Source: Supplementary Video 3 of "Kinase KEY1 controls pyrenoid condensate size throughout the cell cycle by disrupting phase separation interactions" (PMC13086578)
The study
The pyrenoid is a condensate in the algal chloroplast that contains the CO2-fixing enzyme Rubisco and its linker protein EPYC1. The authors study KEY1, a candidate protein kinase, in the green alga Chlamydomonas reinhardtii, using mutants, live imaging, biochemistry and modelling.

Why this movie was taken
To follow Rubisco in living cells through cell division. Left, wild type; right, key1-1, an insertion mutant with very low KEY1 mRNA. Cultures were synchronised by a 12 h light/12 h dark cycle. Top: RBCS1-Venus, a tagged Rubisco subunit (green), over chlorophyll autofluorescence, which marks the chloroplast (magenta). Bottom: Venus channel alone as a heatmap, 0 to 100 arbitrary units (black/blue low, red/white high). Maximum z-projections from a scanning confocal, 0.5 µm z-steps; stacks were taken every 20 min at first, then every 5 min. Clock runs from -100 to 215 min; 0 is the first cell division in each cell. Scale bar 5 µm.

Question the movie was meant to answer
How is Rubisco distributed in the chloroplast before, during and after division, and does this differ between the two strains?

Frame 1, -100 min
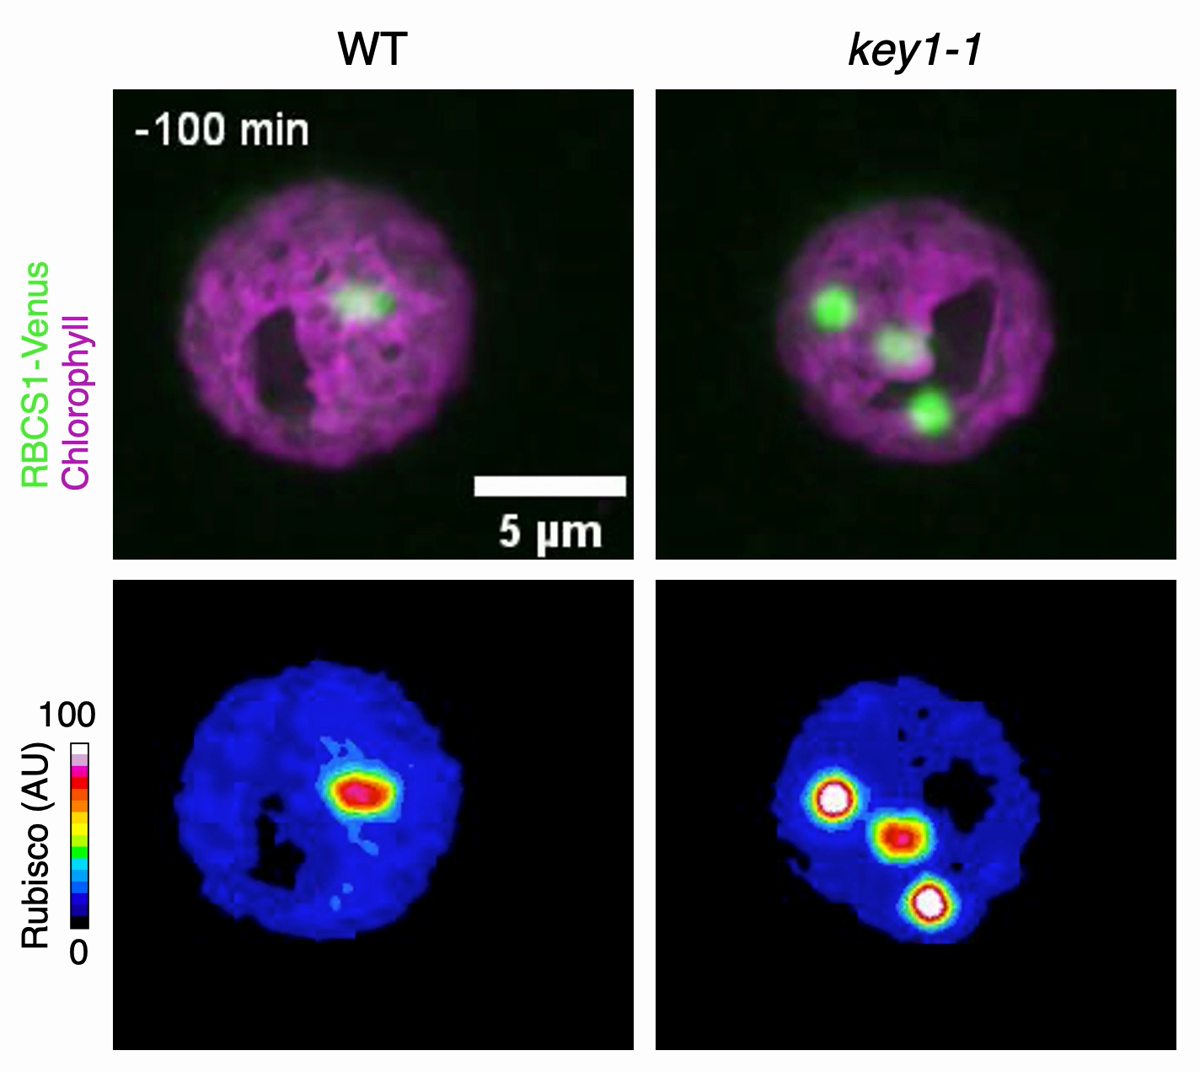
Each Chlamydomonas cell has one cup-shaped chloroplast, and in it Rubisco and its multivalent linker EPYC1 condense into the pyrenoid. From other work, this matrix is liquid-like, is crossed by thylakoid-derived tubules that deliver CO2 to Rubisco, and at division is usually inherited by fission while part of it dissolves into the stroma; daughters that receive no droplet appear to condense one anew (PMC10473226). Phosphorylation of EPYC1 could weaken its hold on Rubisco, so a kinase such as KEY1 is a plausible trigger of dissolution; the movie tests whether dissolution and inheritance change when KEY1 is scarce.

At 100 min before division, both cells are undivided and their Rubisco is mostly condensed. The wild-type cell holds a single, slightly elongated pyrenoid, with weak RBCS1-Venus signal through the rest of the chloroplast, probably dilute stromal Rubisco plus some background. The key1-1 cell already has three separate condensates, so its defect precedes this division. Two are round and reach the top of the intensity scale; the third is dimmer and, like the wild-type pyrenoid, overlaps chlorophyll. Of the bright pair, one also partly overlaps chlorophyll and the other shows little, so that one may lack tubules, although a projection can't settle it. The extra condensates could be left from earlier divisions or have nucleated anew and failed to dissolve or coalesce.

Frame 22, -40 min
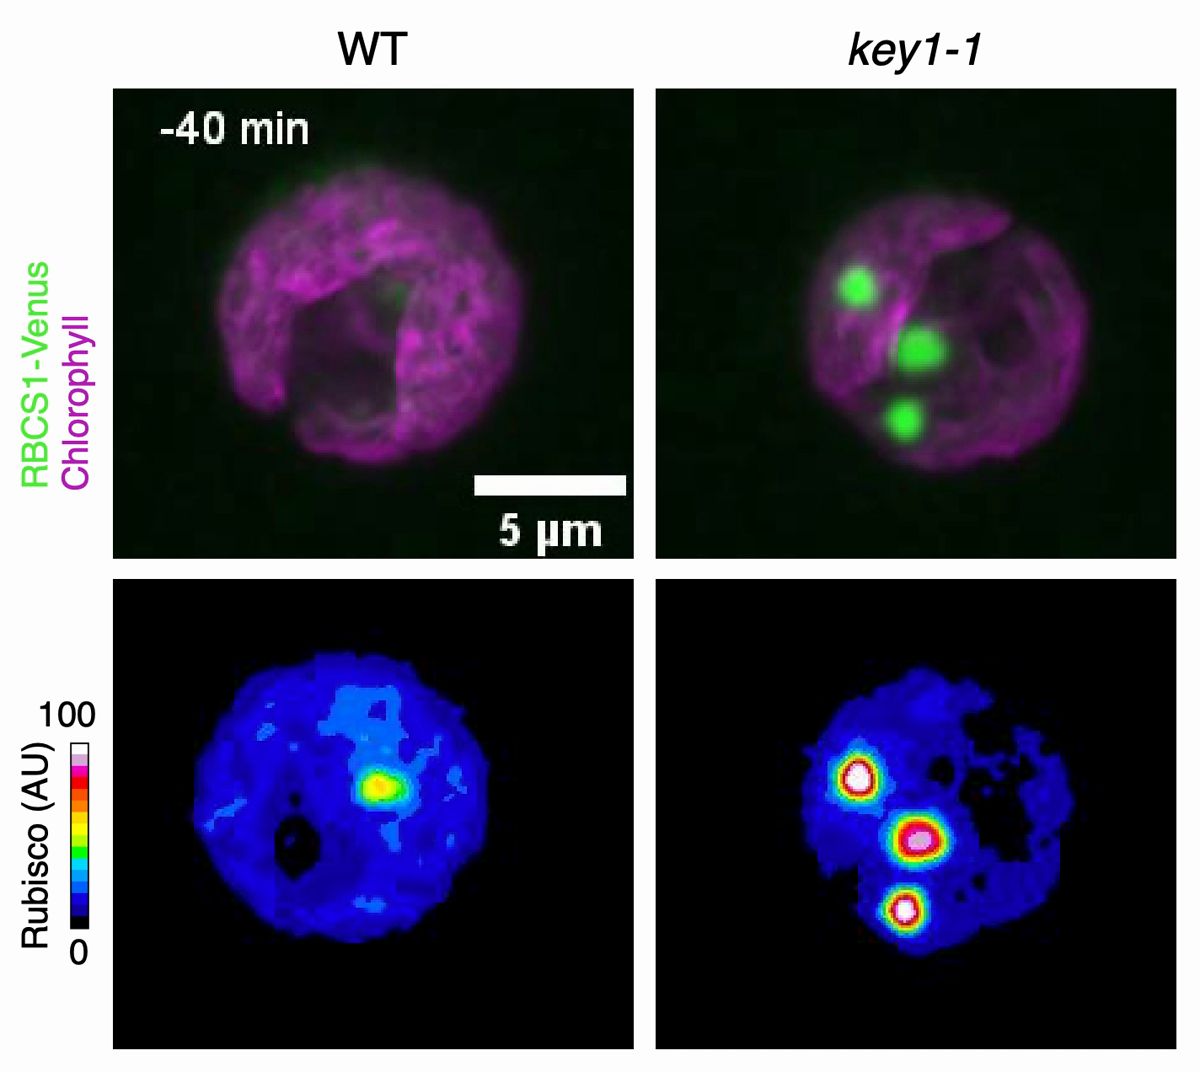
The wild-type cell starts dissolving its pyrenoid well before it divides. The condensate's RBCS1-Venus signal falls by about a quarter by -80 min, by more than half by -60 min, and almost to the stromal level by -40 min, while patches of stroma around it gain signal, as expected if Rubisco is leaving the matrix. At -40 min only a faint remnant marks the old pyrenoid. Probably EPYC1's grip on Rubisco is weakening, perhaps through phosphorylation.

The key1-1 cell keeps all three condensates. The middle one dims briefly and then recovers to above its starting brightness. The outer two still peak at the top of the scale, though their saturated cores shrink, so they may lose a little Rubisco or sink slightly; the stroma barely changes. Their persistence argues against simple bleaching in wild type and fits a need for KEY1 in dissolution.

Both chloroplasts now present a wider opening, probably because the cells are turning or reshaping before cleavage; in other work the protoplast rotates about 90 degrees inside its wall before the first furrow (PMC3273483). The middle mutant condensate thereby loses its chlorophyll overlap, so that overlap was poor evidence for tubules.

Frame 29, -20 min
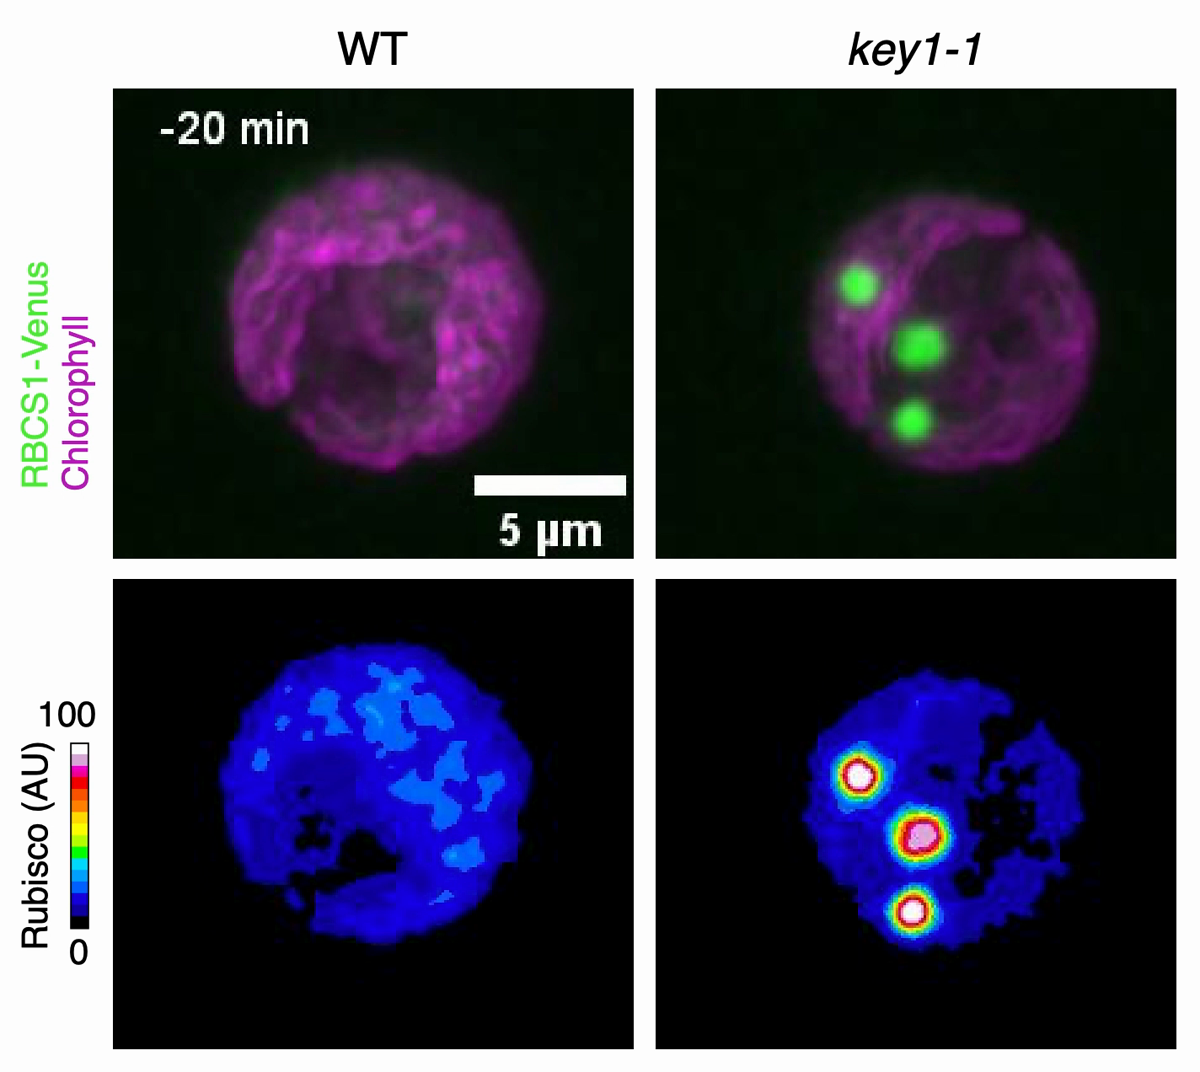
The wild-type cell has now finished dissolving its pyrenoid, about 20 min before cleavage and with its chloroplast still one undivided cup. The faint remnant that marked the old pyrenoid at -40 min is gone and no focus remains. RBCS1-Venus instead lies in low, broad patches across the thicker chloroplast lobes, probably stroma between thylakoids. A small dense body spread through so large a volume should raise stromal signal only modestly, and mean stromal signal is indeed about a fifth higher than at -100 min. That fits dispersal, though a maximum projection can't show that total Rubisco is conserved. Dispersed Rubisco could be shared by both daughters wherever the chloroplast is cut.

The key1-1 cell still holds three rounded condensates of nearly unchanged brightness, and its stroma stays dimmer than wild type's. Its Rubisco apparently remains in the condensed phase, as expected if EPYC1–Rubisco binding isn't being weakened.

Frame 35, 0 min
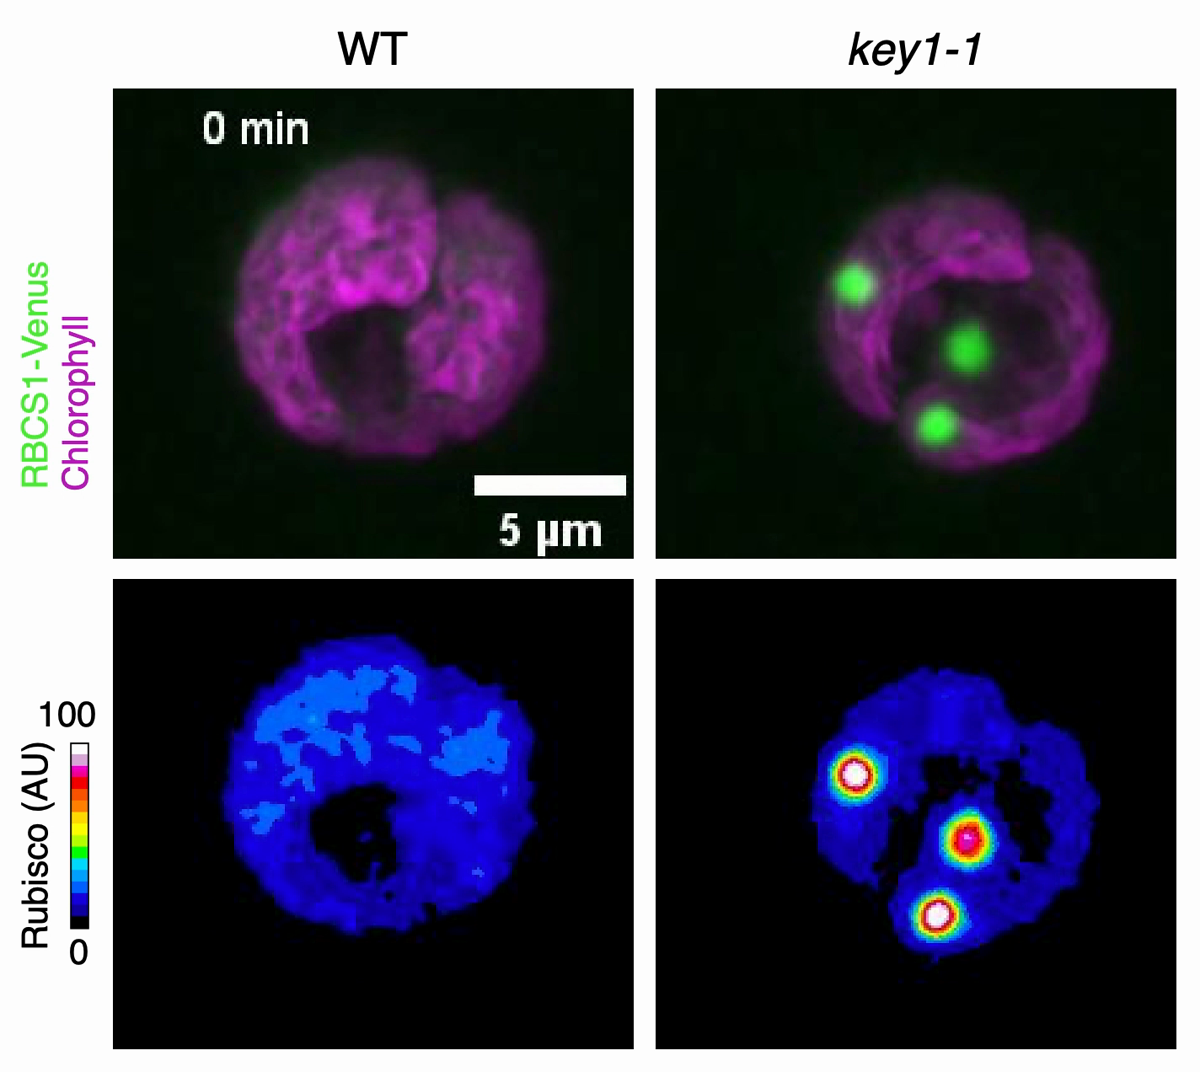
Both cells begin to cleave with their Rubisco in opposite states. In wild type a narrow cleft now splits the thick side of the chloroplast into two lobes, while the far rim still looks continuous, so division has begun but isn't visibly complete. RBCS1-Venus stays low and spread through both lobes with no focus re-forming, so each prospective daughter already holds dispersed Rubisco. The dissolved state thus lasts into cleavage.

The key1-1 chloroplast is notched too, so the mutant can start dividing without dissolving its condensates. The outer two still peak at the top of the scale. The middle one has moved more than 1 µm toward the cell centre, probably carried by the reshaping chloroplast, and looks somewhat smaller and dimmer. Since it dimmed and recovered before, and the stroma doesn't clearly brighten, this isn't good evidence of dissolution. If the notch and the opposite gap mark the cleavage plane, the outer condensates lie on opposite sides and the middle one near the plane, making inheritance depend on position.

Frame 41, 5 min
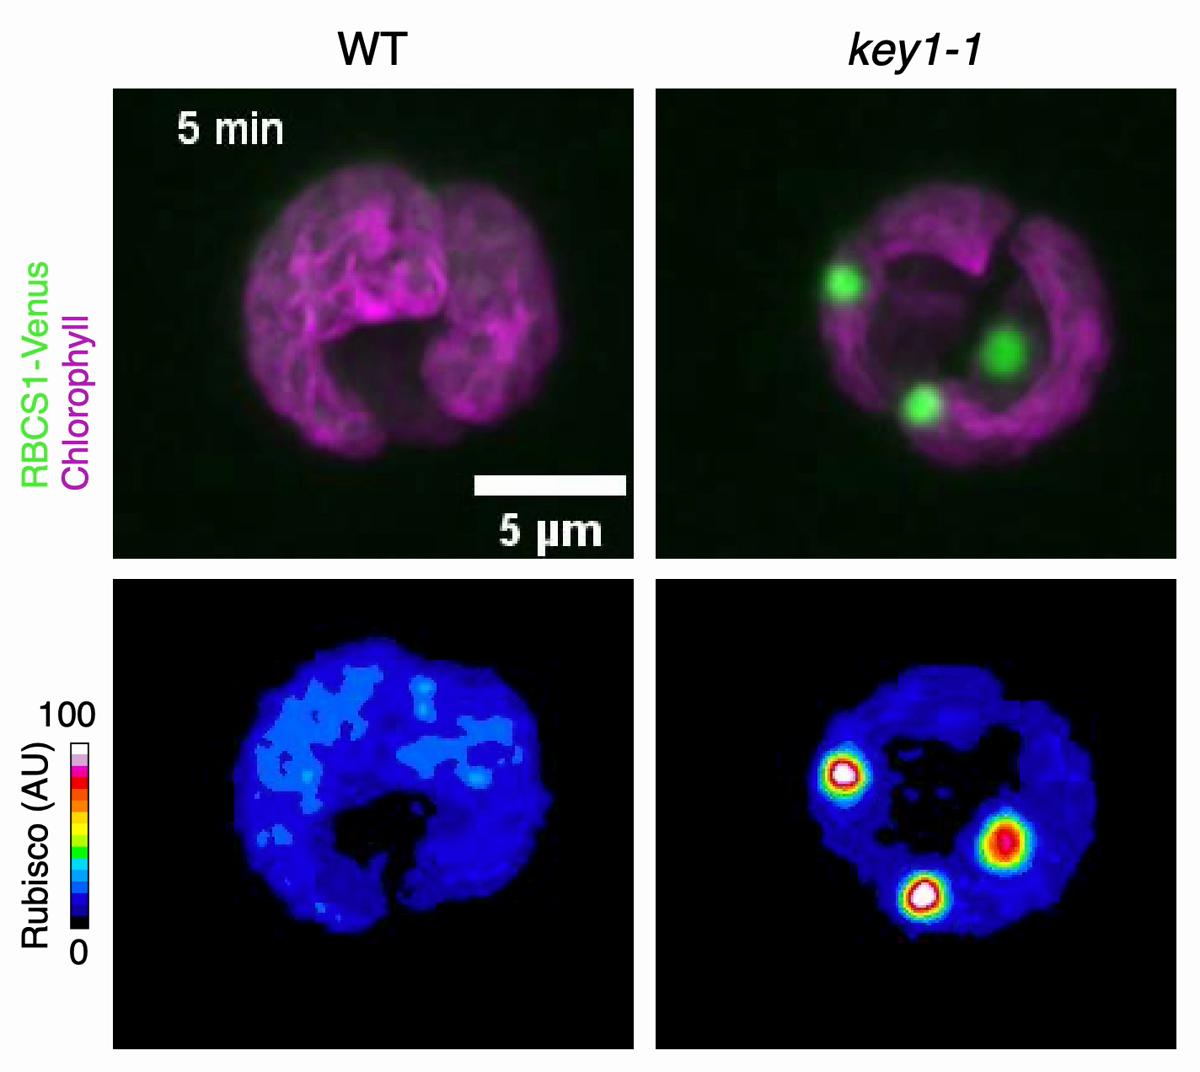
Both chloroplasts are splitting further, and their Rubisco is still in opposite states. In wild type, the thin rim opposite the original cleft has opened in the RBCS1-Venus map and faded in chlorophyll, so the last bridge between the lobes is probably being cut. Rubisco stays low and spread through both lobes. A few spots are marginally brighter, but they are too faint to call re-condensation.

In key1-1 the notch has deepened into a gap through the chloroplast, and the condensates persist as the halves part. The middle one has moved about 1 µm further, away from the presumed cleavage plane and against one half. A second sits at the tip of that same half and the third on the other, so a 2:1 split looks likely, though the projection leaves membership uncertain. The middle condensate's peak has dropped slightly while its outline has broadened; that could be defocus or deformation as easily as Rubisco loss, since the stroma hasn't clearly brightened.

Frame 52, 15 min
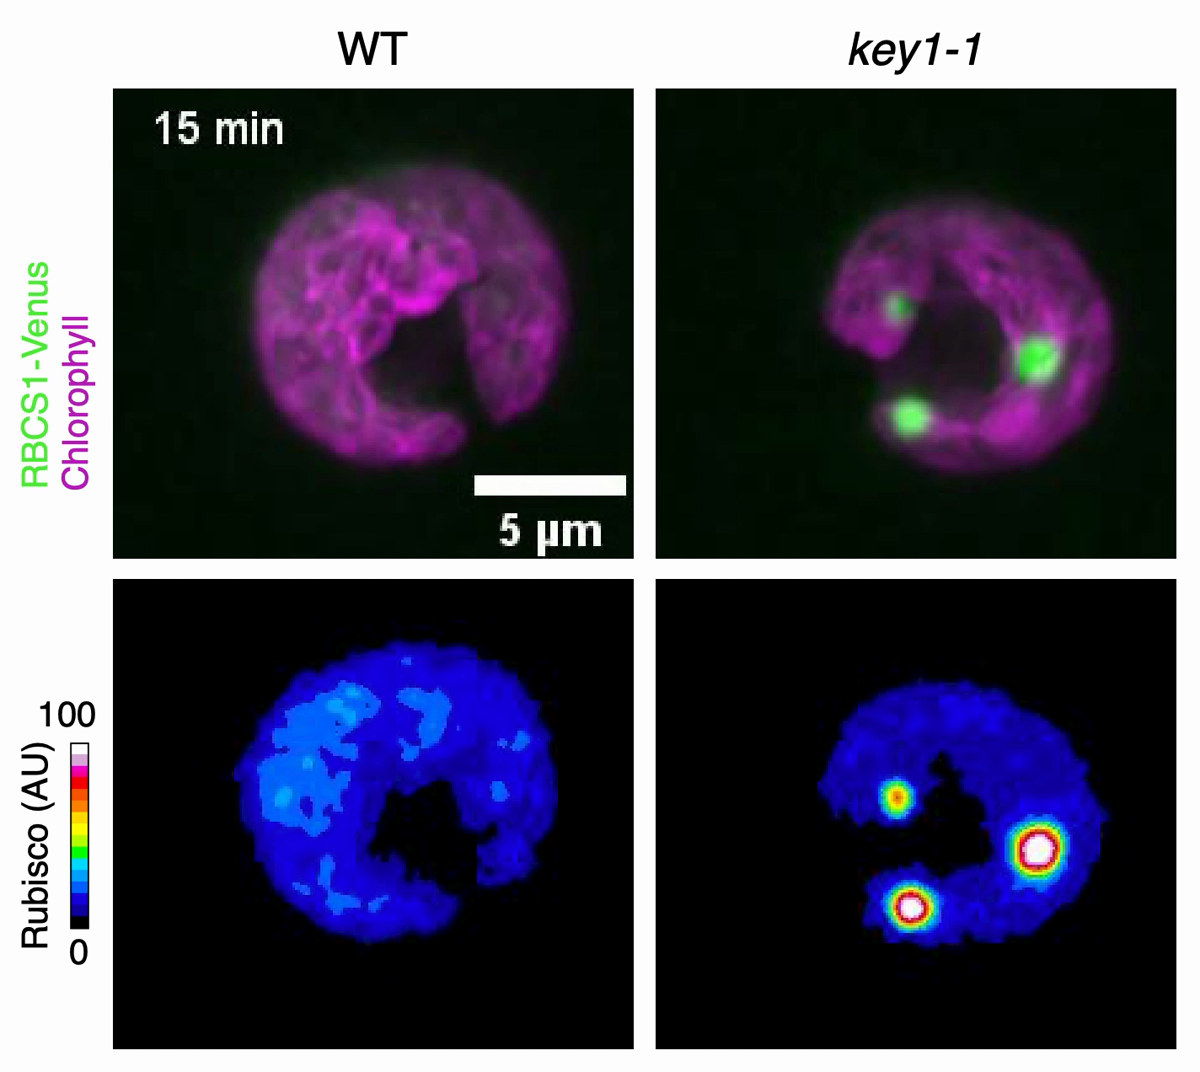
Both cells keep their Rubisco in the state in which they entered cleavage, while their chloroplasts turn or reshape enough to hide the division plane. In wild type, RBCS1-Venus stays low and spread along the whole chloroplast, a little stronger in the thick lobe, with no focus forming, so Rubisco remains dispersed 15 min into division.

The key1-1 cell reorients abruptly between 5 and 10 min. In other work Chlamydomonas protoplasts rotate within the wall before the first furrow forms (PMC3273483), so this later turn is probably something else, such as daughter lobes rearranging or the whole cell shifting. The earlier gap is no longer in view, so whether it cut right through, and whether the split is 2:1, stays open. Three condensates persist. If their identities are followed correctly, the former middle one now reaches the top of the scale against chlorophyll, while one near a free chloroplast end is smaller and dimmer. Rubisco exchange between droplets could do this, but the sudden, simultaneous turn makes changed depth or mistaken identity at least as likely. The stroma hasn't clearly brightened, so general dissolution is unsupported.

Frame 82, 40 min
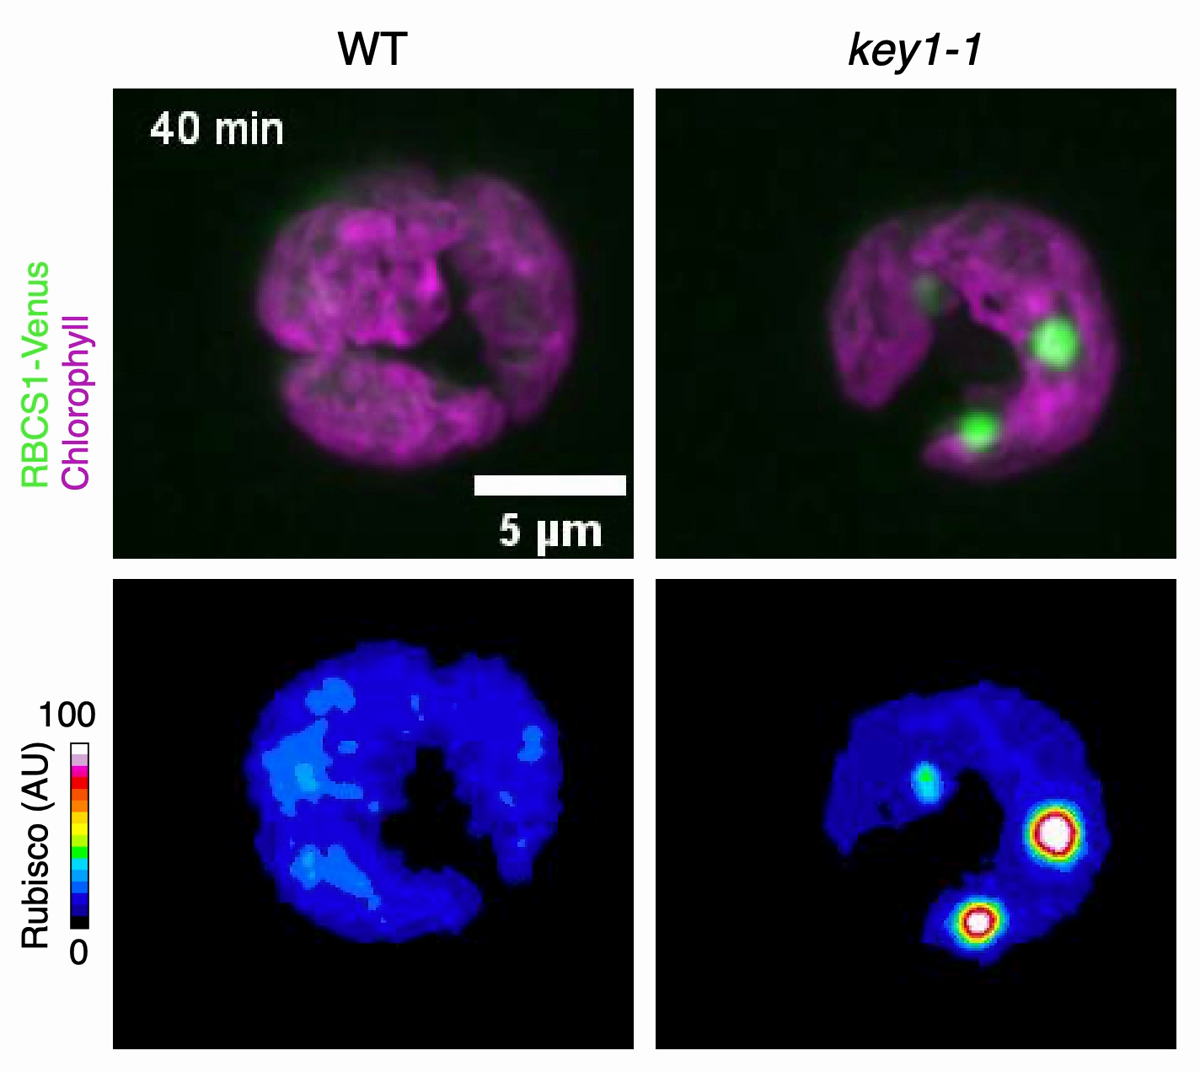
The wild-type cell appears to enter a second round of cleavage with its Rubisco still almost wholly dispersed. By 35 min a new furrow indents one half of the chloroplast, and by 40 min it separates two lobes, while a notch, probably the first division plane back in view, sets off the other half. Chlamydomonas is known to divide in rapid succession within the mother wall, about 30 min per cycle (PMC9448001), so the interval fits. RBCS1-Venus stays in low, broad patches until 35 min, so the cell apparently doesn't rebuild a pyrenoid between these cleavages, and each new lobe already contains Rubisco. At 40 min one spot beside the new furrow becomes slightly brighter than any patch before it, perhaps the start of re-condensation.

The key1-1 cell keeps two saturated condensates, while the small third one flickers but ends clearly dimmer than at 15 min. It may be losing Rubisco, perhaps to the larger condensates by ripening, but its drop and partial rebound around 20 min suggest that depth contributes, and saturation hides any gain elsewhere. A crease now partly sets off one chloroplast lobe, with the small condensate near the junction and both bright ones on the other side. If that is the division plane, Rubisco inheritance will be very unequal.

